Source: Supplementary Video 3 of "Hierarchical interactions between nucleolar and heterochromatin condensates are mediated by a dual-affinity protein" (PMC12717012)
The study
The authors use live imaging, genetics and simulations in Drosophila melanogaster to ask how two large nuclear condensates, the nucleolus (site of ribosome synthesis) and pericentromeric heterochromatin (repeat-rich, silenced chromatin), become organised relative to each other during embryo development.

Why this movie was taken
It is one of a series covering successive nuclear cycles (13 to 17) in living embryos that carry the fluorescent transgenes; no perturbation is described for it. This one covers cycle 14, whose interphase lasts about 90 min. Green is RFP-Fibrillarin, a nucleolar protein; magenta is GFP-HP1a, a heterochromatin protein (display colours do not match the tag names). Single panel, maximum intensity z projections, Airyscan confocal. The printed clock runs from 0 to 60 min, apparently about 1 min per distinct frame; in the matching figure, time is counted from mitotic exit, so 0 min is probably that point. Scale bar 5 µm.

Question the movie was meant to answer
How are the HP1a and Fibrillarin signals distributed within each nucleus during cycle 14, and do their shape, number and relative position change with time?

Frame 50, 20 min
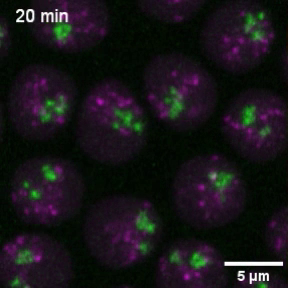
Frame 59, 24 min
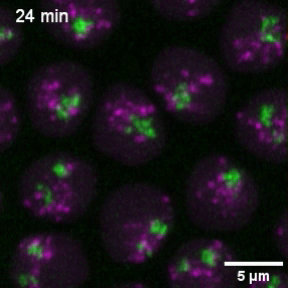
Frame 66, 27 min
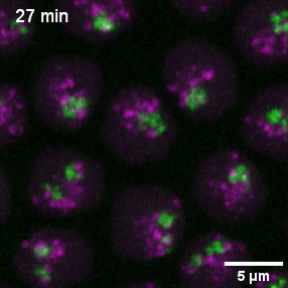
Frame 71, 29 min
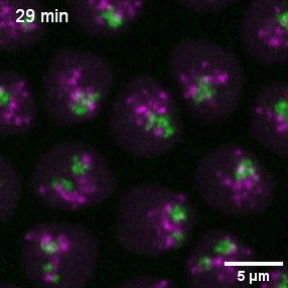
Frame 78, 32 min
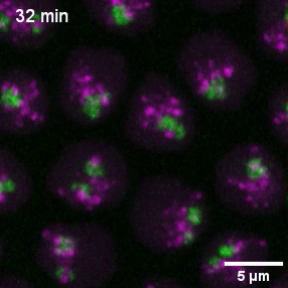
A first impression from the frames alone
An HP1a focus appears lodged inside a nucleolus, with Fibrillarin around it, for over 30 min. Frames show: HP1a overlaps one edge of the nucleolus at 18-22 min, is flanked by Fibrillarin at 27-29 min, and sits in the middle of a ring-like Fibrillarin body at 30-37 min. It becomes a strand between two lobes at 40-50 min and a central focus again at 54 min. The main HP1a mass stays to one side throughout. The notes mention only the late strand. A weaker ring around HP1a appears in the upper-right nucleus at 26-32 min. Established: heterochromatin is usually described at the nucleolar border, and fly rDNA is embedded in heterochromatin. Inference: this could be silenced rDNA repeats or rDNA-flanking satellite threaded through the nucleolus, so that Fibrillarin assembles around a heterochromatin core before any outer shell exists. Persistence through changing views argues against one chance overlap, but a maximum projection cannot exclude a focus above or below.

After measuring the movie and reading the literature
Heterochromatin spot overlies the nucleolus; interior location unproven
In one fly-embryo nucleus a heterochromatin spot lies over the middle of the nucleolus for about ten minutes as seen from above, but the nucleolar protein is not missing there, overlays of unrelated nuclei look much the same, and the source paper already shows heterochromatin attached to the nucleolus at this stage.

The central question, whether an HP1a focus lies inside the nucleolus, cannot be answered from this movie: it is a maximum projection without DNA labels. The tests that could be run do not favour anything special.

In 1 nucleus, a sharp HP1a focus sits mostly at the nucleolar edge at about 18-27 min, moves inward, and lies centrally in 9 consecutive usable images, about 10 min. One early image already counts as internal. Tracking fails at frame 99, so residence over 30 min is not shown. Later HP1a forms an arc joined to the main mass beside or between Fibrillarin lobes, with a clear Fibrillarin dip in only about 2 of 7 images.

The Fibrillarin ring is not there. In 9 of 9 central images Fibrillarin at the focus equals or exceeds its surround; finer profiles show a 3-5% dip in 2 of 9. Among 102 internal foci in 10 of 12 tracks, 14 have any dip and 1 a marked one. A synthetic 40% hole shifts the median but is caught singly only 47% of the time, so small holes are not excluded.

Chance overlay does as well. HP1a borrowed from other nuclei gives internal foci in 32% of overlays, against 33% in real images. On the target's own Fibrillarin, 1 of 10 donors matches its run; the target's HP1a on other nucleoli does so in 2 of 10. Donors may carry real tethers, so this cannot disprove one. In cycles 15-17, overlap appears in 14 of 98 images, never sustained beyond two and never with a dip.

The paper supplies the likeliest reading. It reports heterochromatin tethered at rDNA in cycle 14, shows 359-bp satellite overlapping or indenting the nucleolus, draws a finger entering it, and in Fig. 2a shows an HP1a neck ending on a lobed Fibrillarin body, lost without rDNA. The preprint says the same of a small HP1a section, and 359-bp satellite is known to gain HP1a in cycle 14. I give the tether about 60% and plain projection 30%. That this focus is 359-bp satellite is inference; silenced rDNA is untested.

Fibrillarin assembling around a heterochromatin core is poorly supported, since the focus is mostly at the edge of an existing body first. What remains new is one nucleus's ten-minute central overlap, of unknown depth.

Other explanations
(a) Plain projection of HP1a above or below, no special tether (about 30%). For: donor HP1a aligned by direction gives internal foci in 32% of 2,522 overlays versus 33% of 315 real images. Runs >=9 in 6 of 112 swaps, 6 of 42 long ones. On the target's own Fibrillarin, 1 of 10 donors gives a run >=9 (10 images); the target's HP1a on others' Fibrillarin gives 2 of 10 (14 and 9). Real track 1 also has a run of 10. Against: the same bright focus appears to move smoothly inward at 68-75. The null is weak: one embryo, and donors may carry real tethers, so it cannot exclude a tether either.
(b) HP1a-coated silenced rDNA or R1/R2 units inside the nucleolus (about 8%). For: HP1a on R2-inserted units in ovaries. Untested here.
(c) Fibrillarin assembling around a heterochromatin core (about 2%). Against: the focus is mostly at the edge of an existing Fibrillarin body before it is central; no Fibrillarin hole in 9 of 9 images.
(d) Channel bleed: too small, though the apparent ring is a merge effect.

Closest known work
Nearest: PMC12717012 itself (opened), which has the cycle 14 tether, 359 bp FISH and yz views. PMC10571612, its preprint (opened): a small HP1a section associates with Fibrillarin at the rDNA locus by late cycle 14. PMC5963817 (opened): 359 bp gains HP1a in cycle 14; nucleolus not examined in the passages read. PMC8789037 (opened): HP1a on R2-inserted rDNA in ovaries. PMC9736023 (opened): polytene nucleoli with condensed silent rDNA specks; other tissue. PMC9385865 (opened): transient chromatin tunnels through nucleoli in drug-treated human cells; similar geometry, different cause. Left as new: only the roughly 10-min central overlap followed in 1 nucleus, depth unknown.

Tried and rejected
Fibrillarin hole at the focus: absent in 9 of 9 central target images, small dips in 2 of 9 at finer scale. Enrichment over swapped overlays: none. Unusual persistence: not beyond swaps, including swaps on the target itself. Channel bleed: small. Duplicate frames: collapsed. 3D render: late embryos, cannot test cycle 14 depth. Corrected from my first draft: internal foci occur in 10 of 12 tracks, not 11; other-movie counts had included duplicates; the late Fibrillarin cleft holds in about 2 of 7 images only.

